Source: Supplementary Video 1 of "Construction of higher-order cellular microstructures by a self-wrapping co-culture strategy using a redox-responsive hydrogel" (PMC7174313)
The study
The authors grow mouse NIH3T3 fibroblasts as a confluent single layer (a cell sheet) on a PEG-based hydrogel crosslinked by disulfide bonds. The reductant cysteine cleaves these bonds and degrades the gel. They test how the cysteine concentration (1-50 mM) affects the cell sheet on top, with a view to using such sheets in co-culture with other cells.

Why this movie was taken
It is part of the basic description of the sheet's behaviour, here with 5 mM cysteine. The sheet was grown for about 3 days on the gel in a 96-well plate. It is a single greyscale transmitted-light view (probably phase contrast, Keyence BZ-9000) at 10x, with no fluorescent marker described. The supplement calls it real-time capture; no clock or scale bar is seen in the frames supplied, and the time since cysteine was added is not given. The white text in the first frame is only a laboratory label. The dark specks are not identified.

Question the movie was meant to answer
How does the cell sheet behave while the gel beneath it is exposed to 5 mM cysteine, and in which part of the sheet is any change seen?

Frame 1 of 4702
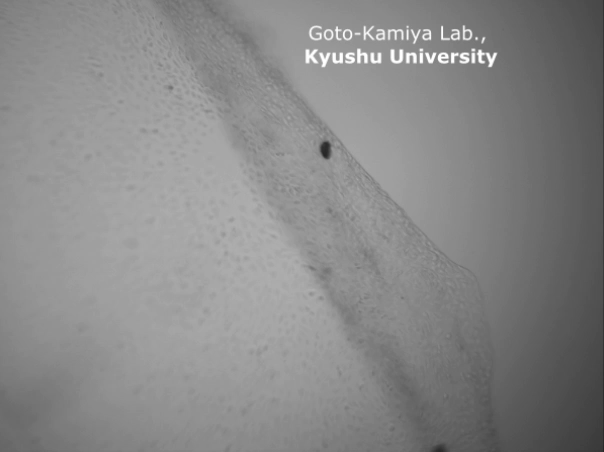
NIH3T3 fibroblasts have grown into a confluent sheet, held together by cell-cell contacts and, probably, by matrix they deposited over about three days. Integrins anchor such cells to the substrate, and their actomyosin pulls on it; a stable gel resists that pull, so the layer stays spread under tension. Here the anchorage is the weak point: cysteine thiols exchange with the gel's disulfide crosslinks, so the network softens and dissolves while the cell-cell links may survive. The experiment asks whether the sheet stays whole as its support goes, and where its stored tension is released first.

The sheet is still continuous, with closely spaced cells across its broad interior, but its margin already looks different. A darker, cell-dense band runs along a smooth free edge, beyond which no cells can be made out. Cells in this band are crisper than many interior cells, so they probably lie at another height, and the band is most simply read as a margin that has lifted and folded over itself, doubling the layer. Local crowding or a sloping gel rim could look similar. Because the time since cysteine addition is unknown, this single frame cannot show whether the margin is moving or whether cysteine caused its shape.

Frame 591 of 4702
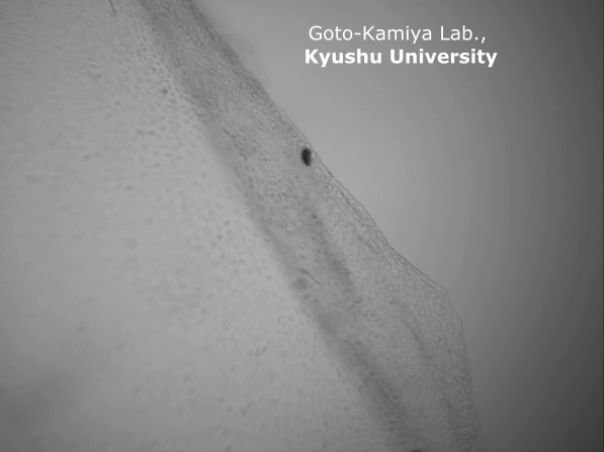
The margin is now retracting inward as a connected tissue, while most of the interior stays anchored. Both borders of the dense band shift toward the sheet's interior at a nearly steady pace, and its cells and attached dark speck travel together. Deep interior cells barely move, which rules out stage drift; some cells beside the band are drawn slightly inward. The band's inner border advances over cells that stay almost in place, which supports a lifted, overlapping flap over simple crowding.

The band also narrows where it was widest, and its creases sharpen, so the flap is probably contracting and buckling as well as sliding. Most likely, cleaved gel no longer resists the tension stored in linked cells and their matrix. How much of that is live actomyosin pull is open: on thermoresponsive surfaces, blocking cytoskeletal activity inhibits detachment (PMC5983614), yet NIH3T3 sheets released at their edge still peel and contract under a Rho-kinase inhibitor or actin drugs (PMC13274700). If capture is truly real time, this is probably too fast for fibroblast crawling. Fluid flow could assist, and without an untreated control cysteine's role remains inferred.

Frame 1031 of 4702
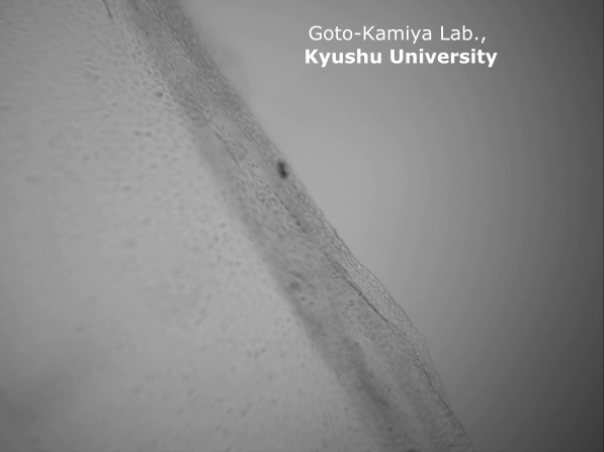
The detached margin is now folding up on itself as it retracts. Its free edge travels inward farther than the cells near its inner border, so tissue between them is being shortened across its width. The band narrows, and a long crease deepens parallel to the edge, mainly in the broader part, where the former bulge flattens. That fits a sheet buckling as stored tension is released, probably because actomyosin pull is no longer balanced by the weakened gel.

The attached speck loses focus and changes outline while nearby cells stay fairly crisp, suggesting that the edge is tilting or rolling out of plane. Its steps lengthen through the interval, so retraction is speeding up, unlike the earlier near-steady pace; adhesions holding the margin may be giving way, though the frames cannot show them. No tear appears, so cell-cell links and probably matrix still hold. Deep interior cells remain in place, keeping the change confined to the margin.

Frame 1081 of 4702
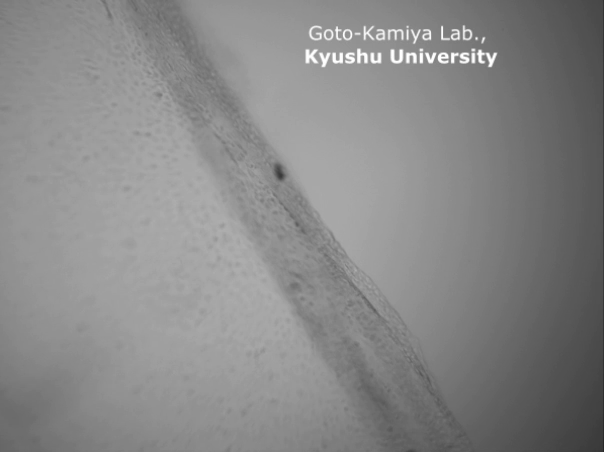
The outer margin keeps drawing inward, but over this short interval the shortening is almost confined to its outer half. The outer border and attached speck move inward gradually, the nearby crease shifts less, and the cells along the band's inner border, like the deep interior, stay almost in place. This graded displacement means tissue is being compressed and folded across the band, rather than the whole flap sliding as it did earlier. Cells near the inner border are probably held by remaining adhesion or by friction with the layer beneath, while contractile prestress pulls in the less constrained outer strip.

The strip outside the crease narrows and the remaining bulge in the outer border flattens, consistent with continued buckling or rolling. The speck's outline changes again, which also fits tilting. Transmitted light cannot tell whether that border is the sheet's true edge or a bend in a rolled layer. No tear opens, so the margin still moves as connected tissue.

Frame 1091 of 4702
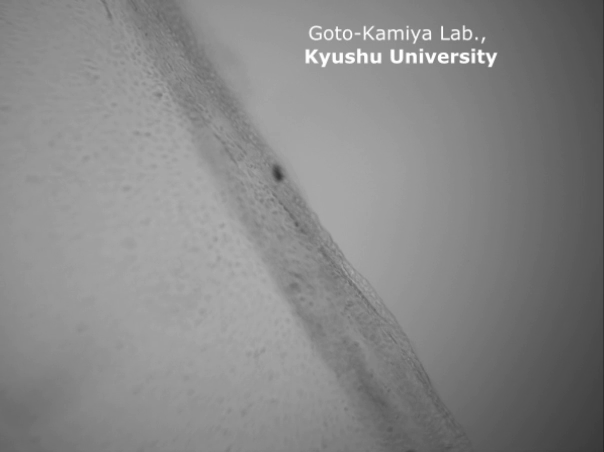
The outer margin now gives way in a sudden slip. Over these few frames the speck and the bulging edge move inward roughly three to four times faster than just before, so something that held the outer strip has probably let go: a few remaining adhesions, or friction against the layer beneath. A short gap in the capture would look similar. The slip is largest where the edge bulged. There the thin strip of cells outside the long crease narrows clearly, while the edge beside the speck retracts less, so the border is straightening. A bulge would be pulled in fastest if tension runs along the rim as well as across it, carried by linked cells and their matrix. Simple rolling of a tilted edge could give the same view, since cells turning out of plane look compressed from above.

The crease and the cells along the band's inner border hardly move, and the deep interior stays in place. For now the crease therefore acts like a hinge for the strip outside it. The edge stays continuous with no visible tear, so cell-cell links still hold through the slip.

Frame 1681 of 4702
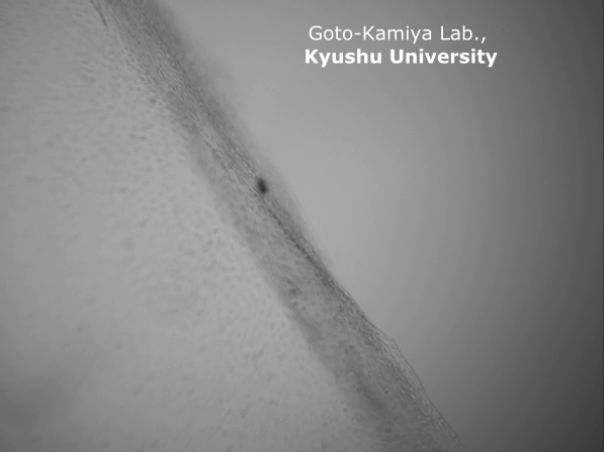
The slip ends within a few frames, and the detached margin then folds inward more and more slowly: the speck's steps fall to about half their earlier size and then shrink to a creep. The speck now lies almost on the long crease, with an out-of-focus fringe of tissue outside it. The visible border there is therefore probably the bend of a folding layer rather than the sheet's true edge. The crease lags behind the speck at first but later keeps pace with it or slightly outruns it, so it is no longer a fixed hinge; it is a fold being carried inward.

The band's blurred inner border stands still at first, then resumes its advance in small steps. Sheet cells just ahead of it are drawn inward too, by about a third of the speck's travel, so the pull now reaches tissue beside the band. Deep interior cells remain in place.

Folding has also spread along the rim. The thin strip outside the crease has merged into the dense band, leaving a small step farther along the edge where a strip still projects. Neighbouring cells probably pull each stretch in after the last through intact links and matrix.

Much of the tension stored at the edge may be spent, or the thickened fold may resist further bending and drag on the layer below. No tear is visible.

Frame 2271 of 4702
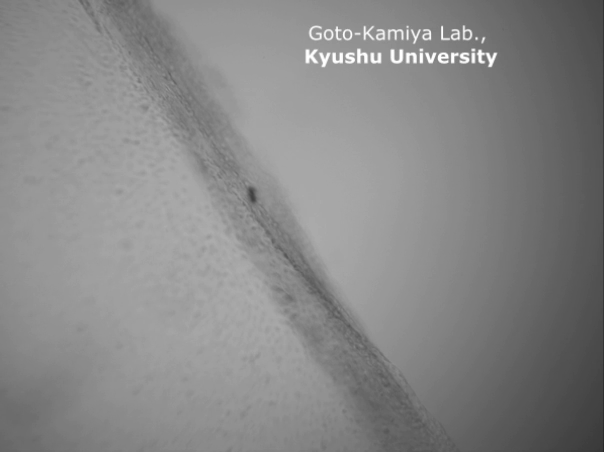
The margin is still creeping inward, so the tension driving it is not yet spent, but its layers now move differently. The in-focus cells, the speck and the long crease are carried inward together by about a fifth of the band's width. The blurred inner border and outer rim of the band move only a few percent of it until near the end, when the margin jumps inward in a small step. The lifted flap is therefore probably stuck against the gel or the layer beneath, while the sheet in contact with it slides; the step may be that grip starting to fail.

Cells ahead of the band are drawn inward as well, by a distance that fades to almost nothing in the deep interior. So the sheet beside the band is shortening, and the change is no longer confined to the folded rim.

The out-of-focus fringe beyond the crease widens because its outer rim retracts less than the crease. Fibroblasts there probably lie at another height; the view cannot say whether above or below the in-focus cells. The speck's narrower outline also fits tilting.

Folding spreads along the rim: the step shifts farther along and the projecting strip shrinks into the band, as if tension passes from stretch to stretch through intact cell-cell links and matrix. No tear is visible.

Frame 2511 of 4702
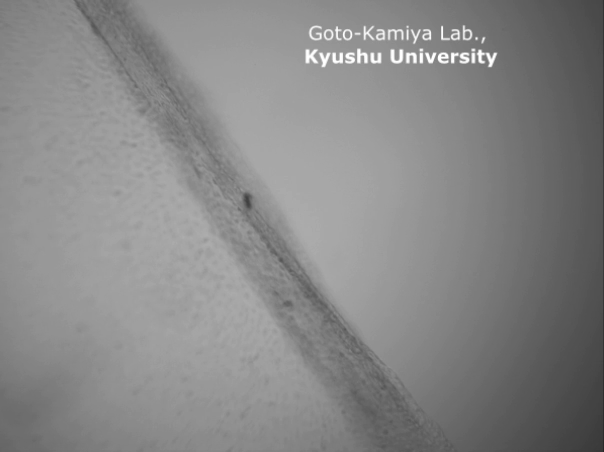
The stuck flap has come loose and now slides inward as a unit over the sheet. Its blurred inner border and outer rim advance together, fastest toward the upper end, where they cover about a quarter to a third of the band's width. The speck and crease, in the sharper layer, creep only about a tenth of it, and sheet cells just ahead move less again. Deep interior cells barely move. Two layers moving at such different speeds is the clearest sign so far that the band is overlapping tissue rather than crowded cells. Its border also looks greyer and softer than the in-focus cells beyond it, as expected at another height.

The out-of-focus fringe narrows because the outer rim now catches up with the crease. A bulge farther up the rim is drawn in and the outline straightens, which tension along the rim, carried by linked cells and matrix, would do; further rolling could do so too.

The release after a long stall suggests grip and slip: friction or a few last adhesions held the flap until the weakening gel or the growing pull freed it. The frames cannot separate these, and fluid flow could help. No tear is visible.

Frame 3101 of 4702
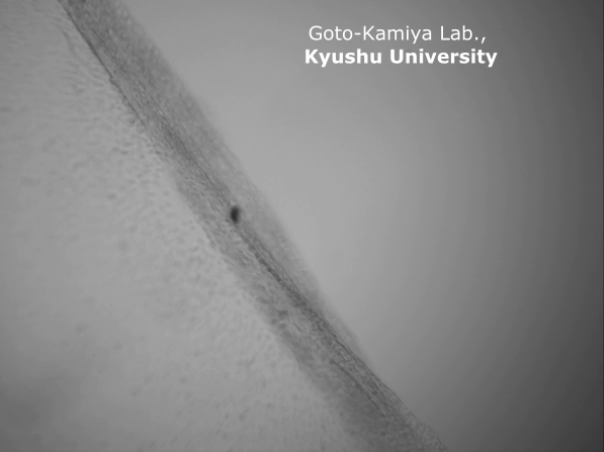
The flap finishes its slide in a quick burst and then stops, while the sheet in contact with it keeps moving inward. Early in the interval both blurred borders and the speck jump forward together; after that the borders stand almost still, as if the flap has caught again. The speck and crease go on creeping, so the grey zone ahead of the crease narrows and the fringe outside it widens. Fringe cells are also better resolved and the speck looks rounder, as expected if tissue tilts through the focal plane.

The main change is now in the sheet beyond the band. Cells beside the inner border are drawn inward by about a fifth of the band's width, those half a width farther in by somewhat less, and those about one and a half widths away hardly at all. The in-plane tension is therefore probably being released in tissue that was still anchored, as its hold on the weakened gel loosens. Neighbouring cells look crisper at the upper end, which may mean the sheet is lifting.

The crease there now nearly meets the stalled inner border, and toward the lower end a fresh crease forms inside the band. No tear opens, so linked cells and matrix carry the pull, and only the deep interior stays in place.

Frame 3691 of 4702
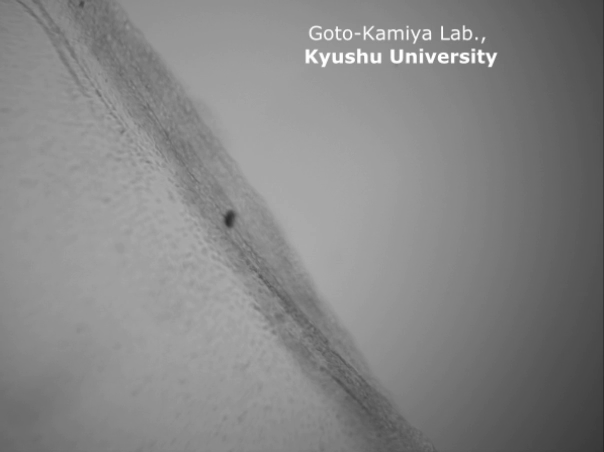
The fastest movement has left the outer rim and now lies at the inner side of the band, most clearly at its upper end. There the dark crease that bordered the band moves inward by about a quarter of the band's width, in a quick step late in the interval, while the dense band hardly moves. A fainter crease already lay just ahead of it; as the first slips forward, this leading crease darkens and extends down the rim. Sheet cells ahead are moving in too, by less the deeper they lie, so tissue is being squeezed between the moving margin and the anchored interior, and probably buckles into this new ridge.

A paler strip of cells opens between the creases and the dense band. Its cells lay within the band before, so it is best read as sheet drawn out from its overlap with the stalled flap. It is not a clear gap, and I see no definite tear.

Cells along the inner side of the band become crisper down past the speck, as expected if they are rising toward the focal plane on loosened gel. Beside the speck the margin only creeps inward and the outer fringe widens slightly. The deep interior, beyond about one and a half band widths, stays in place.

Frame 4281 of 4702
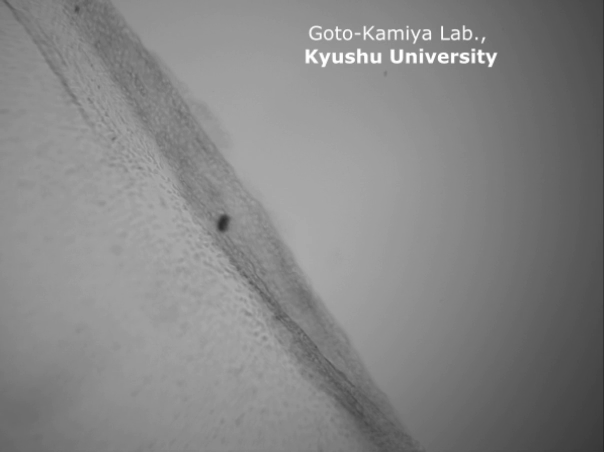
The sheet keeps drawing inward past the stalled flap, in a slow and fairly even creep. At the upper end the leading crease moves about twice as far as the dense band, so the pale strip between them widens. The strip contains resolved cells, which makes it continuous tissue rather than a tear, and it is paler than the band probably because the flap no longer covers it. The crease travels at about the same speed as the cells beside it, so it is a fold carried by the sheet rather than a front sweeping through cells at rest.

Cells ahead of the crease were already moving and still are, by amounts that fade over about one and a half band widths. So the sheet there is shortening toward its anchored interior, probably because weakened gel lets its stored tension relax. The deep interior still holds.

Below the speck, the crease closes on the band's inner border and the grey zone between them almost disappears. This closure travels down the rim, and neighbouring interior cells become crisper as it passes, as if rising toward focus. The outer fringe widens because its rim lags behind the crease, so the tissue between them is being drawn out or unfolded through intact links and matrix.

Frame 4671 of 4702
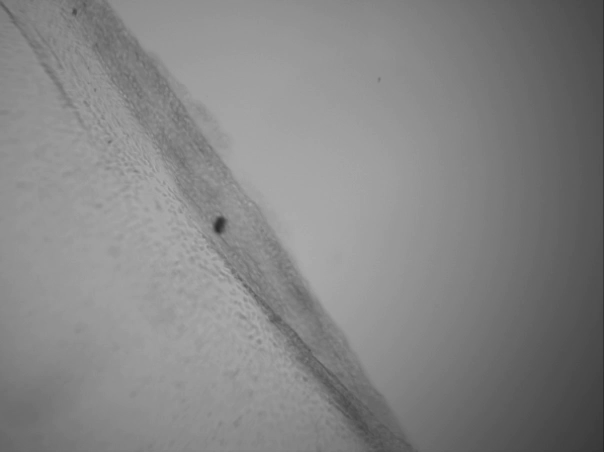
The sheet is still creeping inward as the movie nears its end, but the fastest part is losing speed. At the upper end the leading crease and the cells beside it move about a quarter to a third more slowly than before, while cells about one band width farther in keep their pace. The release of tension is therefore still reaching deeper into the sheet even as it fades near the margin. The crease and its neighbours move inward farther than the dense band, so the pale strip of resolved cells widens slightly again.

Near the speck the margin creeps inward, but the faint outer fringe farther up the rim hardly moves, so it may be loosely attached tissue or gel residue lagging behind. Toward the lower end the outer border moves in a little while the inner border shifts little, and the crease closes on it farther down, so folding is still spreading there.

A small particle in the cell-free area drifts almost straight toward the margin, about twice as far as the speck and faster than any tissue I can follow. Fluid or dissolving gel is therefore probably moving inward too, and may assist the retraction. The deep interior stays essentially in place and no tear opens: cell-cell links and matrix are outlasting anchorage near the margin, but full release is not shown.

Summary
NIH3T3 fibroblasts form a sheet linked by cell-cell contacts and probably by secreted matrix. Tension stored in this layer is normally balanced by attachment to the gel. Cysteine cleaves the gel's disulfide crosslinks, so this anchorage probably fails while the links between cells survive.

Times are frame numbers, as there is no clock. At frame 1 the margin is already a dense band, probably lifted and doubled over. By 591 it retracts inward as connected tissue, and by 1031 it speeds up and creases. A sudden slip of the outer edge at about 1081 to 1097 ends this fast phase. Retraction then slows, and by 1681 to 2250 the flap almost stalls while the sharper layer slides on. From about 2257 the flap slides inward as a unit, until it stops again just before 2650. After that the sheet itself keeps drawing inward past the stalled flap, and cells up to about one and a half band widths from it are pulled in. From about 3500 a leading crease darkens at the upper end, and by 4281 to 4671 a pale strip of resolved cells, probably sheet drawn out from under or over the flap, has widened behind it. The deep interior stays in place and no definite tear opens.

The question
The sheet retracts and folds inward from its free margin as one connected tissue, and the change later reaches the neighbouring sheet, while the deep interior in view shows no clear change. Frames 1, 1081 and 2271 show the margin's retraction and narrowing. Frames 3101 and 4671 show cells beside the band drawn inward and becoming crisper. The movie answers clearly where the change starts: at the edge. It answers the behaviour partly. Lifting and rolling are inferred from focus and overlap, full release is not shown, and only one stretch of margin is in view. The paper's 20 mM movie, which has a clock and spheroids on the sheet, also shows folding from the edge, there followed by gathering of the whole sheet. This movie cannot show that cysteine is the cause or that 5 mM matters, because there is no untreated control, gel signal or time of addition.

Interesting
1. The dark speck starts near the outer border and ends near the band's inner border. Between about 2650 and the end the band's blurred borders hardly move while the speck and crease go on inward. Two layers are therefore sliding past each other, perhaps with some turning at the bend. I am fairly confident of the overlap, less so of rolling. Confocal stacks with labelled apical and basal faces would test it.

2. Retraction goes by grip and slip: a jump near 1090, a stall, a release near 2257, and a stop near 2650. Adhesions may yield in bursts, or friction between the layers may hold and then fail. I am confident of the uneven pace, less so of its cause. Live actomyosin pull is not needed in every case: detached NIH3T3 sheets still contract under Rho-kinase and actin drugs (PMC13274700). Blebbistatin, labelled adhesions and bead-tracked flow would separate these.

3. A faint fringe outside the upper rim lags behind late on, while a small particle in the cell-free area moves toward the margin faster than the tissue. The fringe could be gel residue, shed matrix or loosely attached cells, and the particle suggests moving fluid or gel. My confidence in either identity is low. Fluorescent gel with fibronectin and nuclear staining would identify them and show whether gel loss precedes lifting.

